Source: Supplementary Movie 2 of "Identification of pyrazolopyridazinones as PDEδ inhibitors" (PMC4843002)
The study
The authors compare small molecules designed to bind the prenyl-binding pocket of PDEδ, a protein that helps keep Ras proteins at the plasma membrane, with knockdown of PDEδ, in human pancreatic cancer cell lines that do or do not depend on oncogenic KRas.

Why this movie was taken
It is the vehicle (DMSO) control in a set of long-term time-lapse movies of Panc-Tu-I cells (KRas G12V, classed as KRas-dependent) and PANC-1 cells (KRas G12D, classed as KRas-independent), given DMSO or one of two compounds. DMSO was added immediately before the movie began. Single greyscale panel, apparently transmitted light; no fluorescent marker is mentioned. One frame per hour, 72 frames; the printed clock runs from 00:00 to 71:00 (hours). No scale is given.

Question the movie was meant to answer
How do the number, shape, arrangement and survival of these cells change, if at all, over three days with vehicle alone?

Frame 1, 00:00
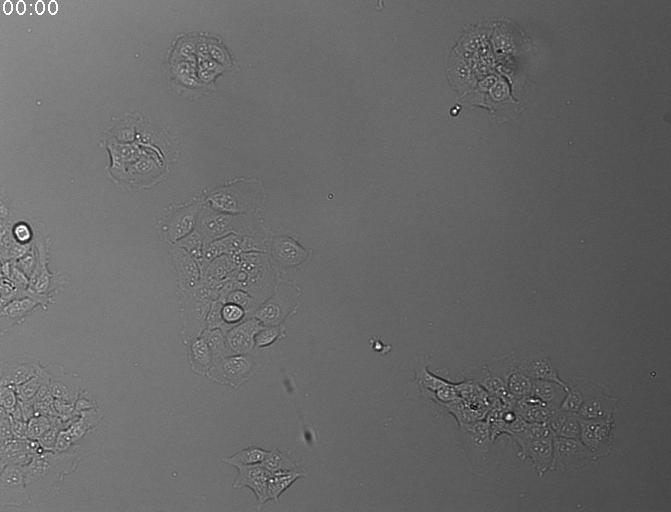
These are human pancreatic cancer cells, probably Panc-Tu-I, growing on a flat substrate as cohesive epithelial islands. Each island is likely held together by cell–cell junctions, while its outer cells push thin lamellipodia onto free surface. From other work, mutant KRas locked in its GTP-bound form signals growth and survival from the plasma membrane. PDEδ helps keep it there by binding its farnesyl tail and shuttling Ras that has strayed onto internal membranes back toward release and recycling. The compounds in this study block that prenyl pocket; here the cells get only DMSO, so the movie records how they proliferate, move and die with PDEδ left uninhibited.

At the start the culture is sparse and looks healthy. Several islands, from about four cells to a couple of dozen, are separated by wide bare areas, so the cells have room to divide and spread. Most are flat and well attached, with visible nuclei and nucleoli, and marginal cells extend broad, thin skirts. Two cells, one in the central island and one in an island at the field's edge, have rounded into compact, refractile bodies. They are probably in mitosis, though a dying cell can look similar; later frames should show daughters or fragments. A few small refractile bodies may be dead-cell remnants.

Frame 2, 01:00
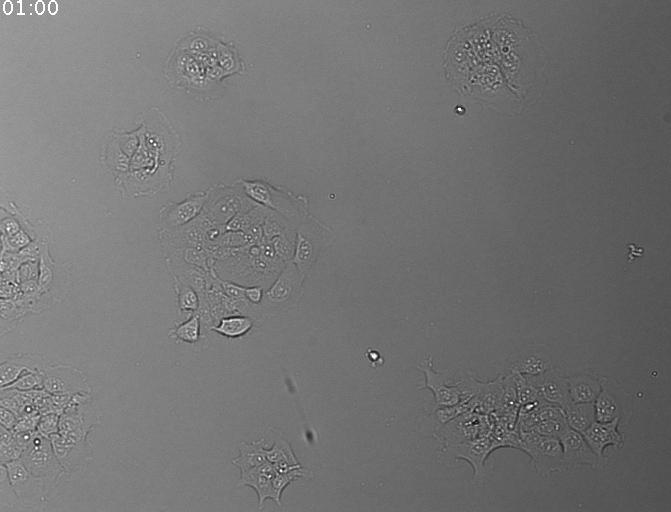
One of the two rounded cells has most likely finished mitosis. In the island at the field's edge two small, close-set cells with clear nuclei lie where the refractile ball had been, as expected of daughters re-adhering after cytokinesis. The central island is less clear. Its ball is gone too, but its neighbours have moved and no convincing pair of daughters replaces it; instead a single contracted, lens-shaped cell with a visible nucleus lies at the lower edge, perhaps the same cell not yet divided. No dying-looking body appears at either place.

The islands are also moving and remodelling quickly while staying cohesive. The central island shortens and rounds up as cells exchange positions, and a bare patch begins to open inside it where neighbours pull apart. The small island beside it rearranges its cells and spreads a broad lamellipodium on one side. The large lower island has smooth concave free edges between pointed attachments, probably actomyosin tension between adhesions. Rac-driven protrusion balanced by contractility and junctions would explain this; one hour in vehicle shows no obvious harm.

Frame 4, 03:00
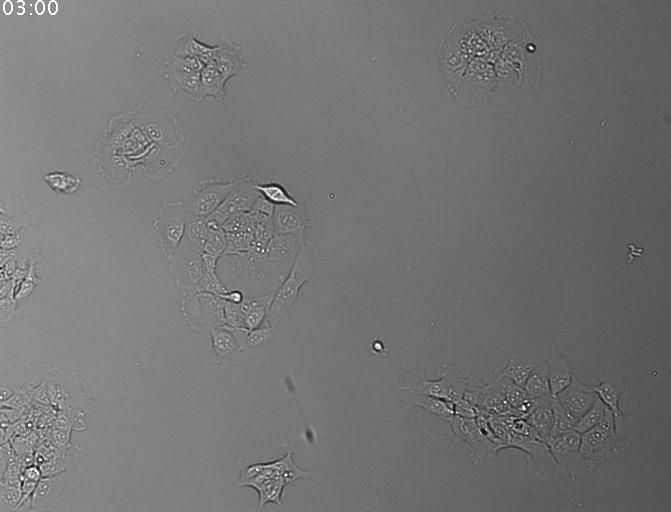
The central island opens a hole in its middle while its cells keep dividing in vehicle. Cells pull apart around a smooth-edged bare area that widens from 01:00 to 03:00, stretching the flanking cells into a ring, as expected when contraction and outward crawling at the rim overcome the junctions between them. At the ring's lower edge, a cell seen at 02:00 as two touching refractile spheres is almost certainly in cytokinesis; the lens-shaped cell contracted there at 01:00 may be its mother. By 03:00 close-set flat cells occupy that spot, probably the daughters rebuilding adhesions and junctions. Cortical actomyosin tension and loosened adhesions normally drive this rounding.

A cell in the small star-shaped island also rounds at 02:00 and is flat again at 03:00, but nucleolus-like spots stay visible inside it and I cannot count daughters, so a brief contraction is as likely as division.

A small cell at the edge of the hole becomes a tiny, tailed refractile body, which could be dying or being squeezed out. At the upper margin, a cell contracts into a bright spindle, either retracting or entering mitosis. The isolated body that appears between islands at 02:00 was not born there; it probably settled from the medium.

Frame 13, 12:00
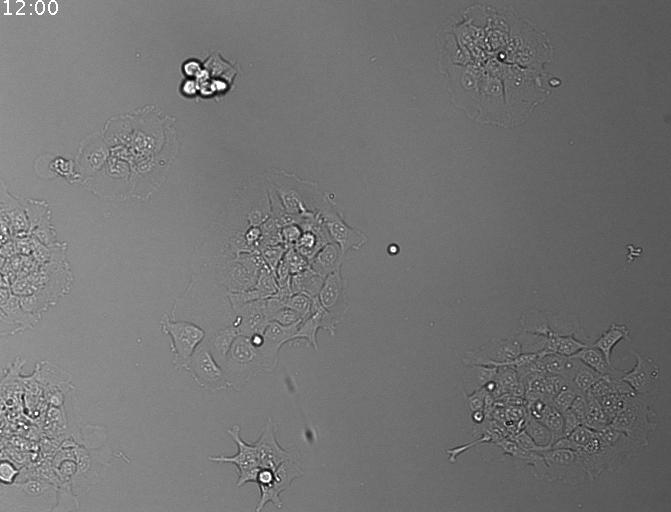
Over these nine hours in vehicle, the cells keep cycling while their islands repeatedly contract, break apart and regroup. The central island's internal opening closes by 08:00, and cells in its lower part stretch away and largely rejoin, as expected when crawling and junctional tension compete. The upper-right island pulls in its skirt and rounds some cells at 04:00, then re-spreads. The large lower island draws together and holds several rounded cells at 08:00–09:00, mostly flat by 12:00. Together with paired rounded cells in the central island at 09:00, this suggests further mitoses.

Three events need other readings. In the small upper island, flat at 10:00 with seven or eight nuclei, some cells round at 11:00 and most are now drawn into a cluster of refractile balls: collective contraction, near-synchronous division, or detachment and death. The star-shaped island carries a rounded body from 04:00 onward, too long for the quick mitosis seen in the central island, so probably an arrested or dying cell. In the lower central island a lobed refractile body at 05:00 gives way to a small bright sphere that stays with those cells to 12:00, probably an extruded dead cell. The isolated cell beside the neighbouring island has spread a lamellipodium and reached that island's edge.

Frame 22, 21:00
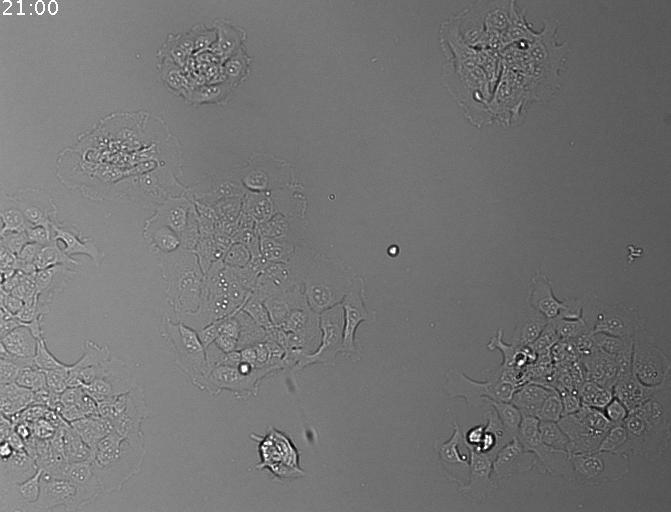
The small upper island most likely contracted as a unit and then recovered. Its refractile cluster, which takes in every cell by 13:00, persists at 14:00, re-spreads from 15:00 and forms a flat rosette by 18:00, which argues against the collective death I had left open. The seven or eight nuclei of 10:00 become only about nine or ten by 20:00, too few for all the siblings to have divided together, so one or a few divisions within a strong shared contraction fit better; a single round cell at 16:00, flat an hour later, may be one of them. Mitosis continues elsewhere: several cells in the lower central island are round at 20:00, some paired, and mostly flat an hour later. A refractile pair beside the lower-right island is probably in cytokinesis.

Growth and crawling are also joining the islands. The isolated cell is incorporated into its neighbouring island by about 15:00–16:00, the central island's margin reaches that same island by 20:00–21:00, and the two islands at the field's edge become continuous. Spindle-shaped cells leave the large lower island and some regroup, suggesting its junctions are reversible.

The star-shaped island's rounded body flattens by 14:00–15:00, weakening my dying-cell reading, but the whole island is now contracted and refractile: either another transient contraction or early detachment.

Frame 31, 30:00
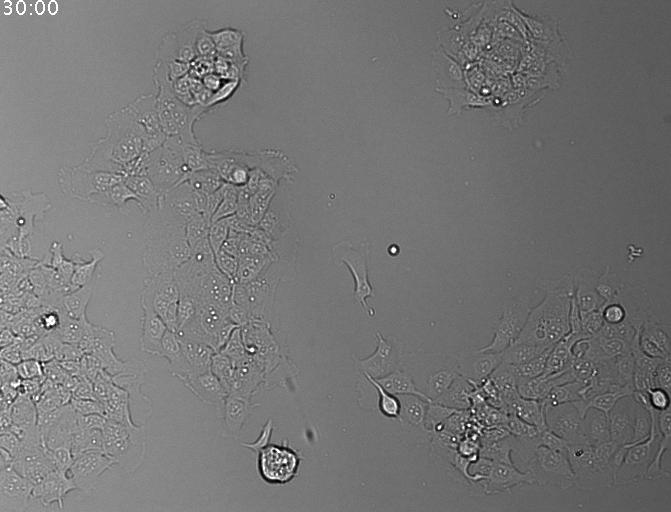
The islands are merging into larger sheets while their cells keep dividing and crawling in vehicle. The central island draws into a longer strip and joins the flat island above it. Between 28:00 and 30:00 that sheet also reaches the small upper island, leaving a smooth concave edge, probably under actomyosin tension. New cell–cell junctions likely stabilise such contacts.

Along the central island's lower flank, a pair of refractile spheres and a nearby rounded cell at 24:00 give way by 26:00 to close-set flat cells, most simply explained by mitosis. The lower-right island shows several rounded cells at 27:00 and others at 30:00, while its margin advances into the gap, where a lone elongated cell now crawls.

The star-shaped island behaves differently: it stretches, contracts and is now a compact refractile ball beside one slender cell. This lasts too long for a brief contraction, so weak adhesion, piling-up or decline is likelier. A lumpy body in the left-hand island could be dying or dividing.

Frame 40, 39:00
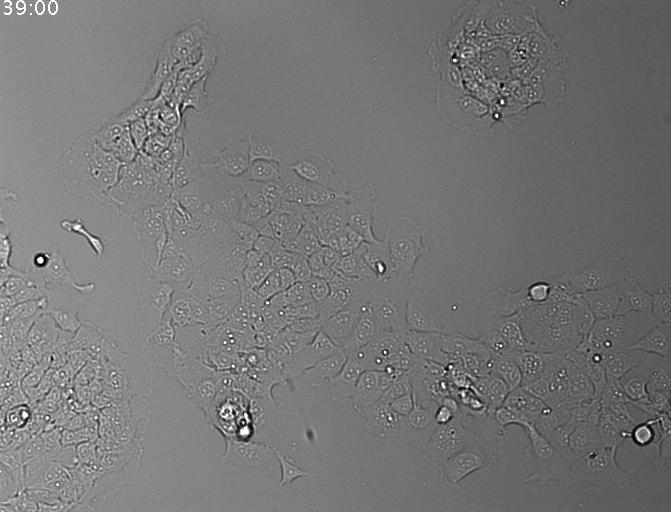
The growing islands are now joining into one continuous sheet, as division adds cells and marginal cells crawl into free space. The central sheet broadens toward the lower-right island, and their cells meet by about 36:00–38:00, probably sealing with new junctions. The small upper island stretches into a strip and packs against the flat cells below it, while the cell spanning the taut concave edge at 33:00 relaxes into the sheet.

The left-hand island tears partly apart: its lower part becomes a dense, smooth-edged sheet, while upper cells pull away as spindles. Several rounded cells in that lower part at 32:00–34:00 are mostly flat by 36:00, consistent with mitosis. Its lumpy body instead becomes a small, bright sphere that never re-spreads, making death likelier than division.

The star-shaped island's ball loosens from 34:00–35:00. A small cell emerges from beneath it at 33:00, probably one of its own, and crawls off alone, and by 39:00 the rest is attached to the central sheet beside flattened cells. A cell able to leave and crawl weakens my suggestion of general decline, although the remaining refractile bodies could include dying cells.

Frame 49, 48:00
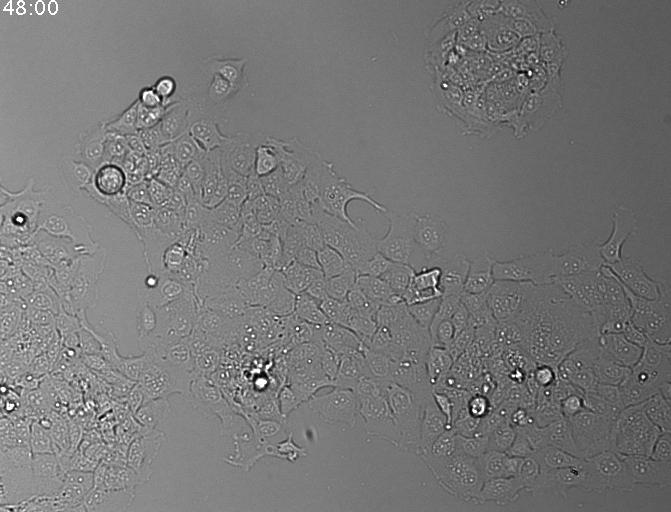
The left-hand sheet re-covers the ground it lost and has probably just touched the central sheet by 48:00, closing the lower end of the gap between them. Marginal cells crawl in from both sides, and spindle cells that had pulled away flatten back into the sheet by about 44:00, supporting reversible junctions. A few cells still detach, including a pair at the upper tip.

Division continues: a rounded cell near that tip at 46:00 is two touching spheres by 47:00–48:00, probably in cytokinesis. Nearby, fluid seems to collect rather than a cell divide. A broad flat cell at the margin bulges at 40:00, carries a row of clear vesicles along its edge at 41:00, and at 42:00 the place holds several thin-walled clear chambers. From 43:00 a single sphere with internal partitions sits there, and by 46:00 it is nearly twice as wide as the rounded cells beside it. An hour later a sphere only two-thirds as wide lies there, probably the same body after losing most of its fluid. Large vacuoles in one cell, or fluid trapped among a few cells, would both fit.

The former star-shaped island mostly flattens into the sheet, leaving bright granules and a small sphere, probably dead-cell remnants. The left-hand sphere still never re-spreads, supporting death there. Losses remain scattered in vehicle.

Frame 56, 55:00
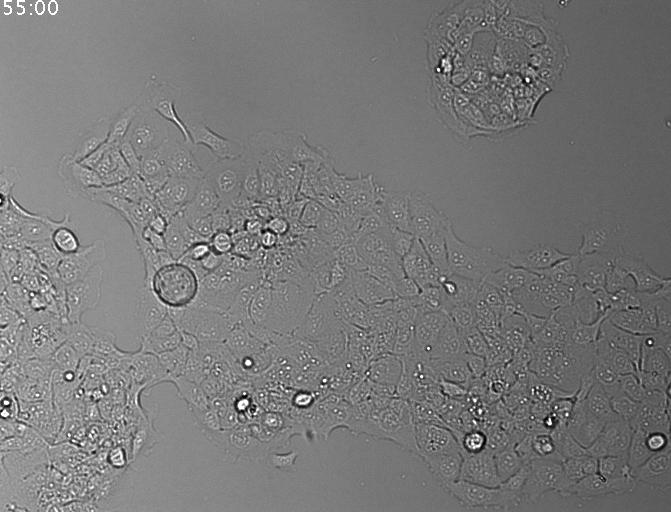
Cells keep dividing within the joined sheet, while one giant cell or fluid-filled structure swells instead of dividing. The sphere that shrank at 47:00 refills steadily through the interval to roughly one and a half times its 48:00 diameter, about three and a half times the volume if it is truly spherical, keeping a smooth rim and granular interior without cleaving. A slow, hour-by-hour gain after an abrupt loss suggests fluid entering behind a barrier that has resealed: water entry into a vacuole or fluid trapped by the epithelium. Passive swelling of a dying cell explains this less easily, but transmitted light cannot separate them.

Ordinary mitosis stays quick. Beside the gap, a rounded cell with a bar-like, probable metaphase plate at 48:00–49:00 gives way to two close-set cells by 50:00; a rounded pair at 53:00 is flat an hour later. At 55:00 another barred round cell and a cluster of rounded cells suggest further divisions.

The left-hand and central sheets stay joined, confirming the contact suspected at 48:00, and a taut concave edge suggests the bridge bears tension. The detached cells at the upper tip largely re-spread into the sheet.

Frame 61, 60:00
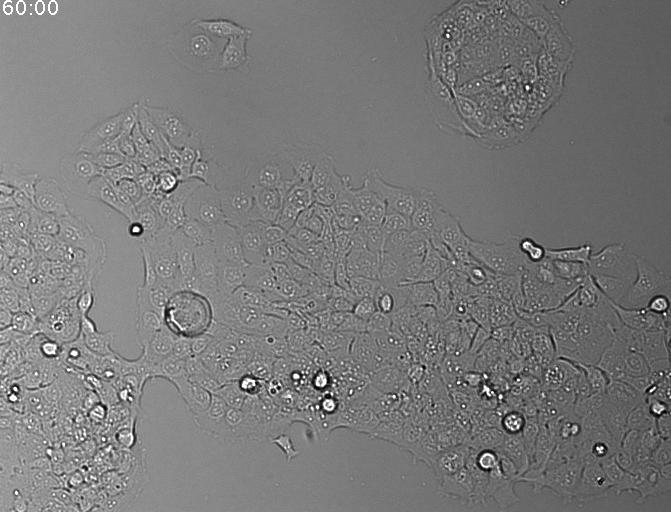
Vehicle-treated cells keep dividing, but crowding has not locked the sheet in place. The cell with a barred interior beside the gap flattens by 56:00, and most of the rounded central cluster by 57:00, as expected of mitosis. Further rounded cells near the upper tip suggest new divisions. At the right-hand sheet's upper margin, a cell round at 58:00 becomes lobed and then dumbbell-shaped, so it is either dividing slowly or dying.

Cells at the upper tip pull away and by 59:00–60:00 form a separate three-cell island, correcting my impression of lasting re-attachment. Crawling traction probably overcame their junctions with the sheet.

The giant sphere grows little more. Its internal compartments change shape, and refractile material collects along one side, favouring fluid pushing contents aside, though a vacuole and a trapped lumen remain indistinguishable. A compact dark-rimmed sphere crosses the gap from the left-hand sheet without spreading, so it is probably a loose dead cell or remnant.

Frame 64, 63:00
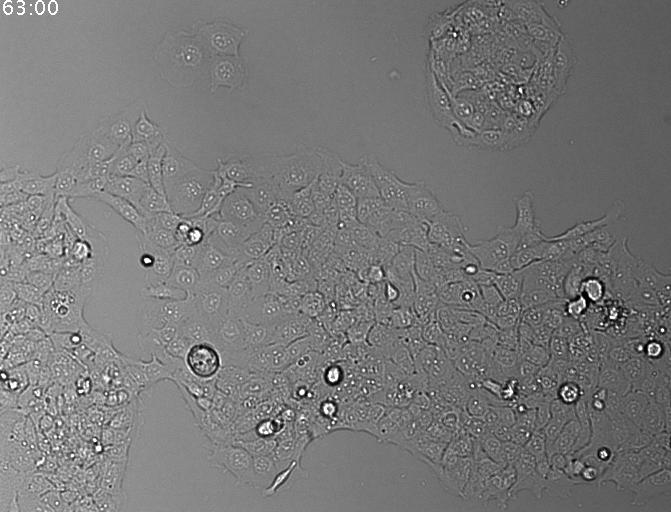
The giant sphere abruptly loses volume, for the second time. It stays large through 62:00 as its internal compartments shift, then shrinks within an hour to about two-thirds of its earlier diameter, with a darker, sharper rim; that is roughly 70 percent of its volume if it is a true sphere. Slow filling over some 13 hours ended by a drop within one hour, as happened at 47:00, suits a vacuole or trapped lumen that fills, bursts and reseals. Pancreas-derived organoids likewise inflate, suddenly collapse and expand again (PMC7903752). A dying cell condensing is now less likely, because the body had already recovered once. Two neighbours round beside it at 62:00 and are flatter by 63:00, so they may be dividing or retracting.

Division continues in vehicle. The right-margin dumbbell gives way to close-set cells by 61:00, favouring division over death. Near the upper tip, a cell round since 60:00 shows a probable metaphase plate at 62:00 and becomes two bright bodies by 63:00, probably cytokinesis after a slower mitosis. In the right-hand sheet, however, a granular cluster appears by 62:00 and persists, probably a fragmenting cell.

The left-hand and central sheets now meet above the gap as well, enclosing it as a hole, while the three-cell island stays separate and spreads.

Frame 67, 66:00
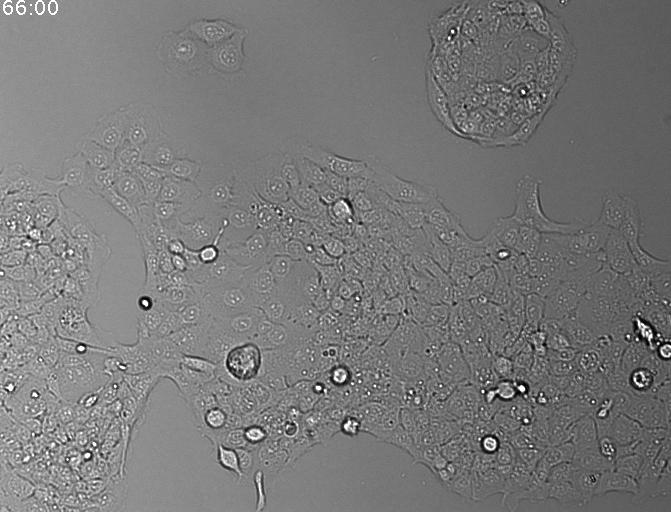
Vehicle-treated cells are still dividing at 66 hours. The bright pair near the upper tip flattens by 64:00, supporting the cytokinesis reading. Beside it, spindle-shaped cells contract by 65:00. An hour later one has probably given way to two small, close-set daughters, while its neighbour is a refractile ball trailing a thin process, probably a retraction fibre still holding its adhesion as it enters mitosis. In the upper-right island, two large rounded cells at 64:00 are gone by 66:00, leaving elongated marginal cells around a smooth rim, perhaps under actomyosin tension.

The giant sphere regains only a little width in these three hours and does not spread. It shifts across the sheet as a unit and becomes lumpy in outline, so it is a self-contained body, a vacuolated cell or a small cyst of a few cells, rather than fluid pooled under the epithelium; a dying cell remains possible. The right-hand granular cluster shrinks to compact debris, supporting cell death there.

Below the lower free margin, a slender cell that has long crawled outside the sheet draws its tip away without joining it, and crawling cells narrow the enclosed gap only slightly.

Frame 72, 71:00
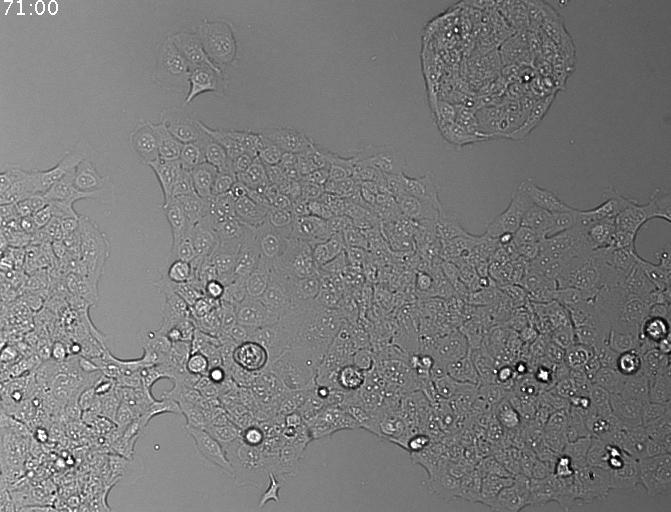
Vehicle-treated cells end the movie still dividing, with no collective loss. The detached island gives a clear example: one of its three cells rounds at 67:00, cleaves by 69:00 and re-spreads, leaving four cells. The ball I expected to divide probably did: its process is severed, and a rounded pair at its position, one barred like a metaphase plate, becomes four by 70:00. A nearby dark-rimmed sphere stays round from 67:00 onward, probably arrested or dying, and new compact bright clusters in the right-hand sheet suggest scattered death.

The sheet also keeps tearing and rejoining. Its upper bridge parts by 70:00, so the enclosed gap reopens, while cells below span a new bridge around a small, smooth-edged hole. Crawling and actomyosin tension probably compete with junctions. The giant sphere collapses a third time at 68:00, to three-quarters of its width and with a crumpled outline, then smooths and begins to refill by 71:00. Renewed filling suggests it still holds a working barrier, so a living vacuolated cell or tiny cyst is likelier than a corpse.

Over three days, division clearly outpaced loss, turning sparse islands that covered about a third of the field into a broad, mobile sheet over about three-quarters of it: the baseline for judging PDEδ inhibitors.

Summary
These pancreatic cancer cells, almost certainly Panc-Tu-I, live as cohesive epithelial islands. Proliferation adds cells, while crawling and contraction compete with cell–cell adhesion to shape the tissue. From other work, PDEδ helps keep KRas at the plasma membrane by binding its farnesyl tail and delivering it toward recycling endosomes (PMC5524651); vehicle should leave this intact, though the movie does not show Ras itself.

At 00:00 the islands are sparse and skirted by lamellipodia. Cells repeatedly round, cleave and re-spread, usually within one to a few hours. One small island draws together into a refractile cluster at 12:00 and is a flat rosette by 18:00. Islands touch and fuse from about 15:00; the central and lower-right islands meet by 36:00–38:00, and the left-hand sheet joins by about 48:00. Contacts stay reversible: a three-cell island separates by 59:00–60:00, and the upper bridge between sheets parts by 70:00. A giant sphere, present from 43:00, slowly fills and abruptly collapses three times, at 47:00, 63:00 and 68:00. Scattered cells probably die, but by 71:00 a broad, mobile sheet covers much of the field.

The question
With vehicle alone, cell number rises strongly, and separate islands (00:00, 12:00) become a broad sheet (39:00, 60:00, 71:00); the area covered grows from about a third to about three-quarters of the field. Cells remain mostly flat and attached, interrupted by mitotic rounding, by transient contraction of whole islands and by spindle shapes at free margins. Most cells apparently survive: suspected deaths are scattered, though compact refractile bodies are more numerous at 60:00 and 71:00, when there are also more cells.

The movie answers clearly for growth and arrangement, but only partly for survival, because transmitted light and hourly frames cannot always separate mitosis from death. I made no full cell count, and cells also cross the field's edges. The flat, skirted cells match the companion Panc-Tu-I movies and not the PANC-1 control. In those companions, islands collapse into dark clumps by 47:00 with Deltarasin and draw into dense, granular masses by 71:00 with Deltazinone 1, which never happens here. One field per condition cannot test KRas dependence, or whether DMSO itself matters.

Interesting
The small upper island draws together at 12:00 and re-spreads by 18:00. Its nuclei do not double (seven or eight at 10:00, about nine or ten at 20:00), so a collective contraction with one or a few divisions is likelier than synchronous mitosis of siblings. I am moderately confident, since the nuclei overlap. A histone label with a myosin reporter would test this.

The upper-right island grows but never joins the sheet, and its lobed, lamellipodial edge (00:00–39:00) becomes a smooth, sharply defined rim (60:00–71:00). A supracellular actomyosin cable might be restraining spreading, or distance alone may explain its isolation. The rim is clear; the mechanism is a guess. Imaging F-actin and myosin, then laser-cutting the rim or inhibiting myosin, would test it.

The giant sphere follows clear chambers that appear at 42:00. It widens about 1.7-fold between 47:00 and 60:00 without cleaving, loses a third of its diameter within an hour by 63:00, collapses again at 68:00 and is refilling at 71:00. Such slow filling and sudden emptying resembles pancreas-derived organoids that inflate, rupture and reseal (PMC7903752), so a tiny cyst or a vacuolated cell is likelier than a dying one. The volume cycle is measured; its cause is not. Membrane, fluid-uptake and viability dyes with confocal imaging, or blocking ion pumps, would distinguish them.

